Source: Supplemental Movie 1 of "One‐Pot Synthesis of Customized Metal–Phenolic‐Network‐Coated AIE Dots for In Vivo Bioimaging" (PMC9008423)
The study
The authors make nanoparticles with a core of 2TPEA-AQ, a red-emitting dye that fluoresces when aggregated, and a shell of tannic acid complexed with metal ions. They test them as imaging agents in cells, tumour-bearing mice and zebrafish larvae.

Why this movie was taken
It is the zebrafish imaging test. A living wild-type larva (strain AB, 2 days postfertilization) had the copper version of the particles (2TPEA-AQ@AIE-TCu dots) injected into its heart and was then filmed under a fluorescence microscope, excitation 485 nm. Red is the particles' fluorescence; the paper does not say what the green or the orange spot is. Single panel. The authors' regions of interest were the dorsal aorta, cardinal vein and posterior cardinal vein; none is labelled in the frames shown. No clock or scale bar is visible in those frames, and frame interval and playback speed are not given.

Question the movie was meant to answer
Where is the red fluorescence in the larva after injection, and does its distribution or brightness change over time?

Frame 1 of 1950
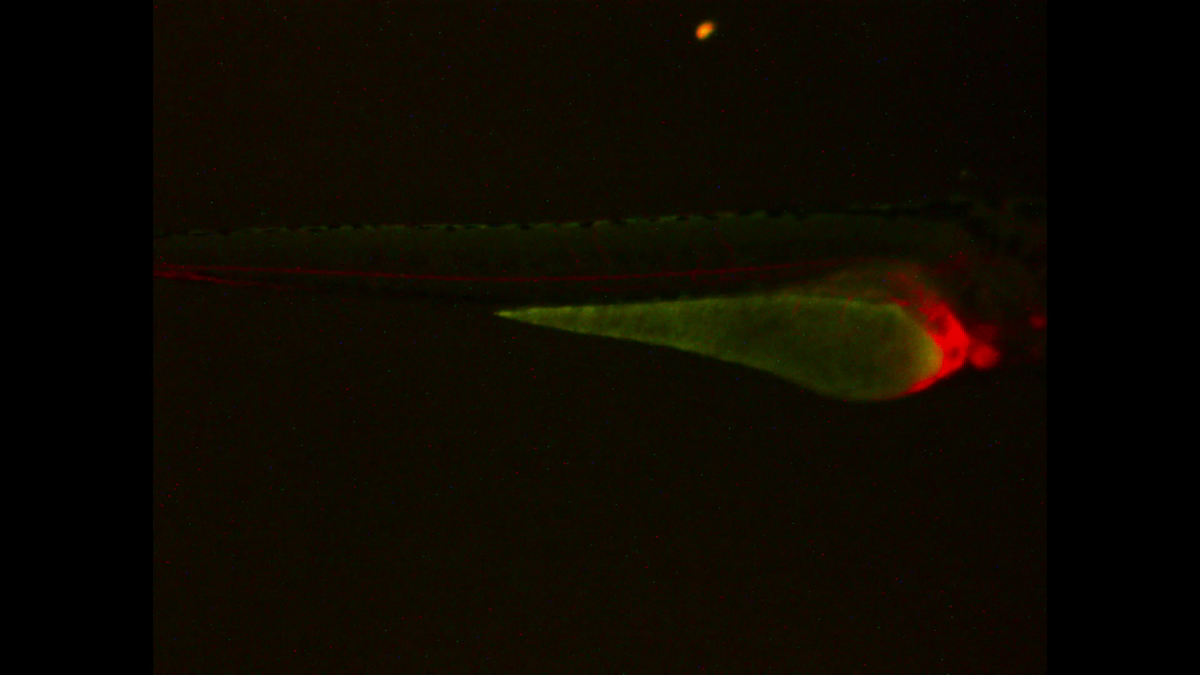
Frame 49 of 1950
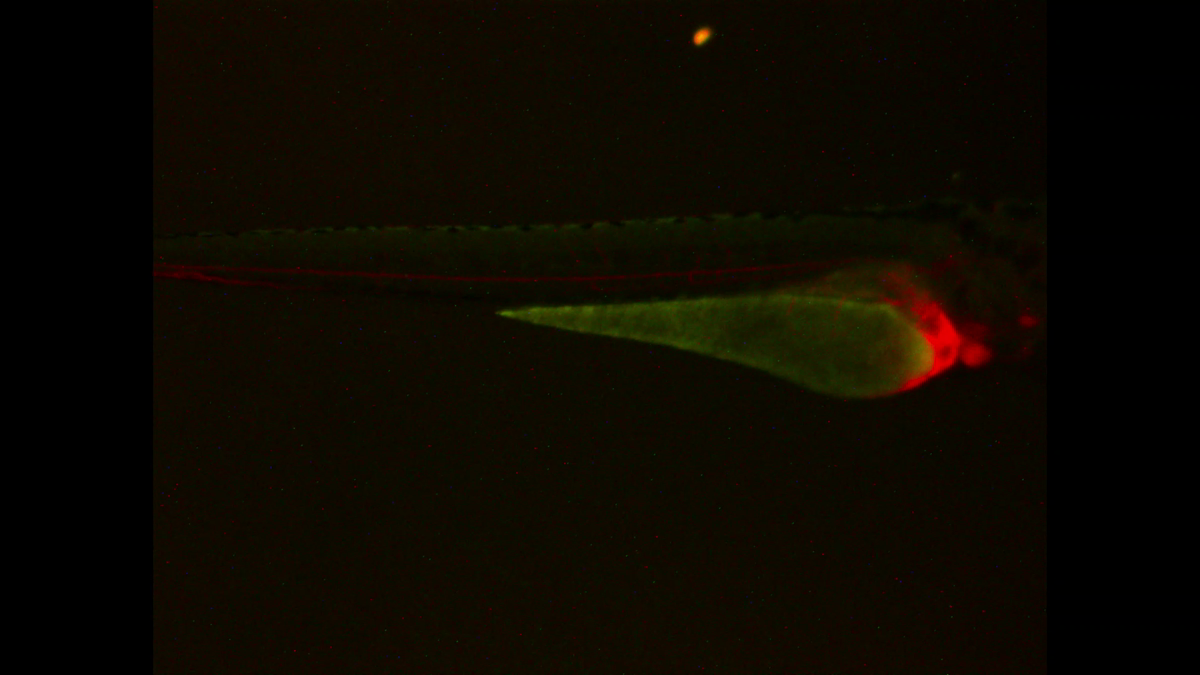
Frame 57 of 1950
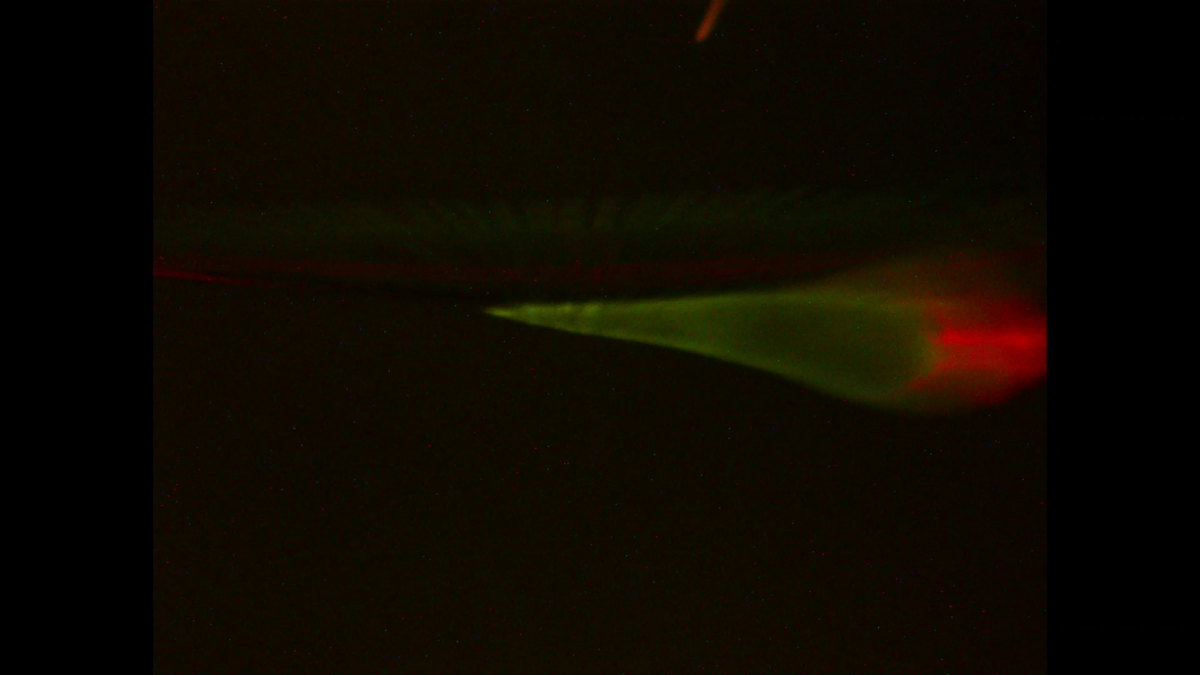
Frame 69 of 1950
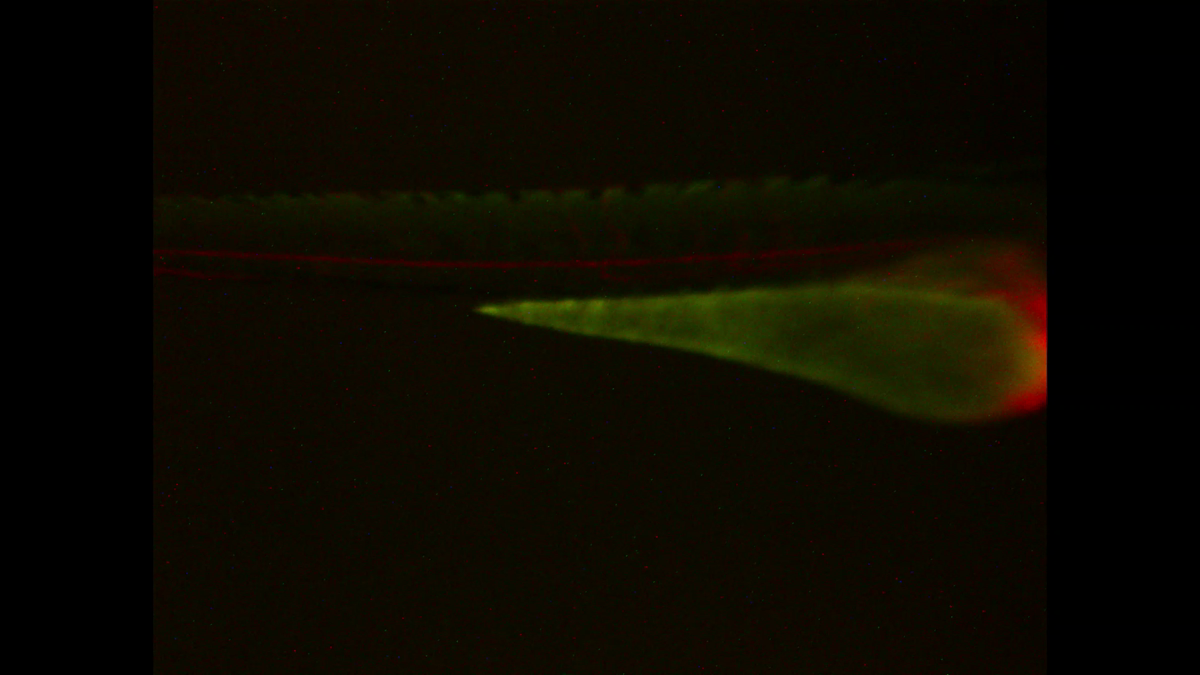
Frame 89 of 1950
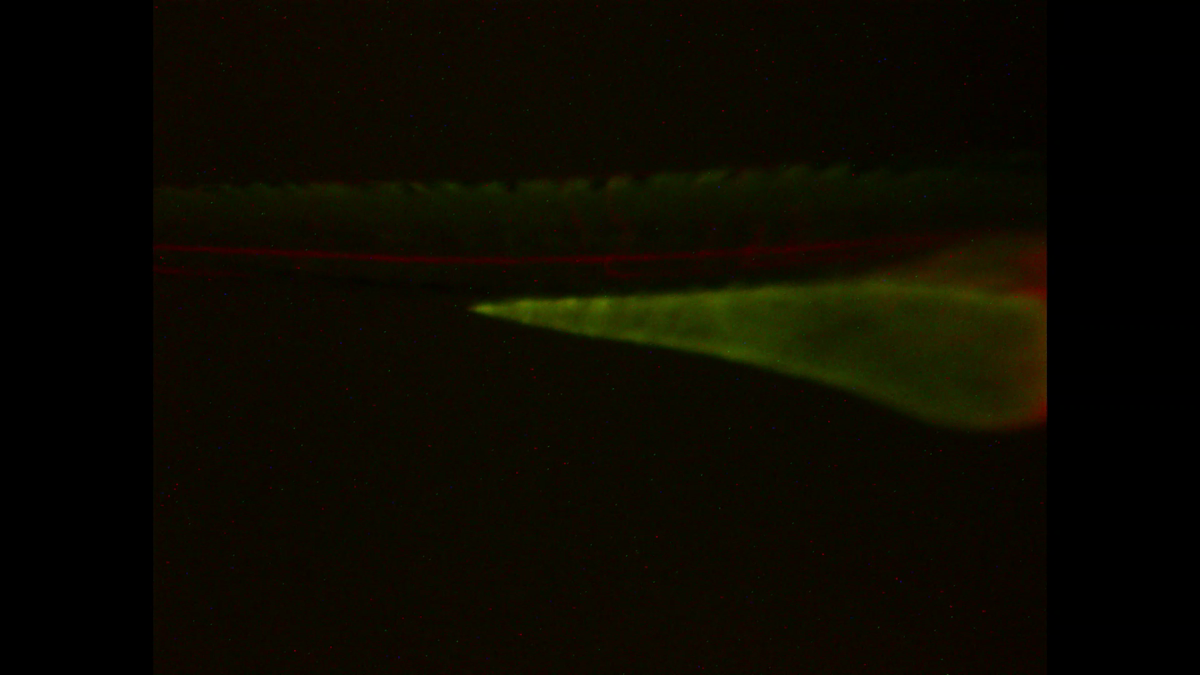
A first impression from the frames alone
The store beside the heart inflow stays bright while the aorta is supplied with ever fewer dots. The crescent at the yolk front is bright in the first frames, while the headward posterior cardinal vein is still largely unfilled by tail-derived blood (that edge reaches the hooks only near frame 1089). Venous return from the trunk therefore cannot have made the pool, although it may add to it later. If the pool were blood flowing freely into the heart, the heart should keep sending dots into the aorta. Instead the aorta fades by roughly two thirds and the probable heart lobes are no longer evident, yet the crescent is still bright with the same gaps. Inference: much of the store is cut off from through-flow, as leaked dots around the heart or yolk, dots held on the common cardinal vein wall, or a stagnant inflow pool. Blood from the head or the other side's cardinal vein could be what now feeds the aorta. This weakens the notes' idea that slow venous collection explains the pool.

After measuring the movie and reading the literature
Injected dye pool outlasts dye in the aorta
In one zebrafish larva injected at the heart with fluorescent particles, the bright patch between yolk and heart kept about three quarters of its signal while the aorta and the probable heart chamber lost two thirds or more, so most of the patch was probably not freely feeding the heart; an injection leftover or a sluggish pool is the ordinary explanation.

The decisive tests, exchange of the pool and its position relative to the vessel lumen, cannot be run on this film, and there is one larva (1 of 1) and no second movie. What follows is a mismatch seen, with its cause inferred.

Dots injected at the heart of a 2-day larva should leave through the dorsal aorta, turn in the tail and return by the cardinal veins. The first reader noticed that the bright crescent between yolk and heart does not fade with the aorta.

The mismatch is real. With the camera parked over the trunk, the aorta loses about two thirds of its red at 14 of 14 positions. Bleaching and focus do not explain it: the yolk is steady or slightly brighter, drift is under a pixel, and the vein brightens. Early aortic streaks run tailward. After correction for zoom and yolk brightness the crescent ends with about 73% of its starting signal in much the same pattern, so 'stays bright' is right for the peak but overstated for the total. The round lobe in front, probably a heart chamber, falls about 78% in 9 of 9 end frames.

Trunk venous return cannot have made the pool: it is complete at frame 1, whereas dots reach mid-yolk in that vein near frame 1110. Had a well-mixed pool been the heart's main supply, lobe and aorta should have kept roughly the pool's fraction. That much of it lay outside the main stream is therefore a fair inference, at about 65%.

Several results cut the other way. A bright spot in the head gains signal. The aorta's first large drop is almost simultaneous along most of its length, so the slow early flow, about 48 um/s if the film is real time, against about 390 um/s at this age, was not constant. Pool pixels plateau, yolk normalisation varies with zoom, and late refilling by the trunk vein cannot be excluded, since the full pool is unseen for most of the film.

The authors injected into the heart, and their uncoated control left residue at the injection point; an injection residue is the plainest reading. The paper reports the aortic fade and says all dots converged in the vein, while Figure 6 crops out the pool. For this larva, that sentence needs a caveat. Residue at an injection site is a familiar kind of result, so this is a new case of a known kind, of modest interest. Optical sectioning with a vessel reporter, or photobleaching the pool, would settle it.

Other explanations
1. Pool washed out, then refilled by dots returning in the posterior cardinal vein. For: the vein is bright and continuous to the yolk front by frames 1670-1745; the paper says the dots converged in the vein. Against: the vein front reaches its headward end late, the end crescent keeps the early pattern, the lobe just downstream stays dim. About 20% as main cause; some late top-up is likely.
2. Ordinary lumen feeding the heart, with constancy exaggerated by thick vessel geometry, glare or soft saturation. For: the common cardinal vein is a broad sheet over the yolk at this stage (established knowledge); plateau near 231. Against: areas below the plateau persist and lobe/crescent falls about 4-fold. About 15%.
3. The front lobe is an injected droplet, not a heart chamber (about 25%, can coexist with any of the above). No marker; its 8-14% changes in frames 1-49 are too few to call a beat. This would weaken the lobe argument but not the aorta/pool mismatch.
4. 'Same gaps mean fixed dots.' Rejected as evidence: pigment cells or vessel shape would give fixed gaps in flowing blood too.
5. Bleaching, focus, zoom or gain: excluded as main cause of the aortic fade by yolk, vein and drift; zoom remains an uncertainty of perhaps 10-20% on the pool total (inference).

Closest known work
Nearest: PMC9008423 (source, opened): aorta fade, vein filling, and residue at the injection point for the uncoated control. Left as new: a similar residue with the coated dots, and its numerical mismatch with aorta and lobe, in one larva. PMC9665412 (opened, passages): nanoparticles injected in the duct of Cuvier, the injection site marked on the whole-embryo figure, particles associated with venous endothelium; 1 h later, no pool-versus-aorta time course in the passages read. PMC8190279 (opened, passages): dyes injected in the pericardial cavity of 3-dpf larvae spread quickly to vessels, yolk injections stay mainly at the injection site; same idea of a local depot, different cargo and time scale (and a reminder that pericardial leakage of small dyes need not persist). PMC9598615 (opened, passages): 2-dpf blood speed 387 +/- 144 um/s, for comparison only. PMC6199111 (opened, passages): AIE nanoparticles injected retro-orbitally at 7 dpf gather in caudal haematopoietic tissue and liver; different site. No paper found in the searches measures this mismatch.

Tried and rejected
A first registration printed nothing and a first kymograph script ran out of memory; redone. Automatic tracing in a check jumped to the wrong vessel; only its yolk values are used. Lobe separation by a neck column failed in two early frames. An apparent late rise and fall of the lobe (14.5k to 28.6k to 12k) was image drift across a fixed box: lobe plus crescent stayed near 254k, and it vanished after alignment on the crescent. Early lobe changes were not accepted as heartbeat: 7-8 distinct images, changing zoom, and many near-duplicate file frames. Flow speed in windows after frame 500 was too weak to use. The persistence of gaps was dropped as evidence for fixed dots.

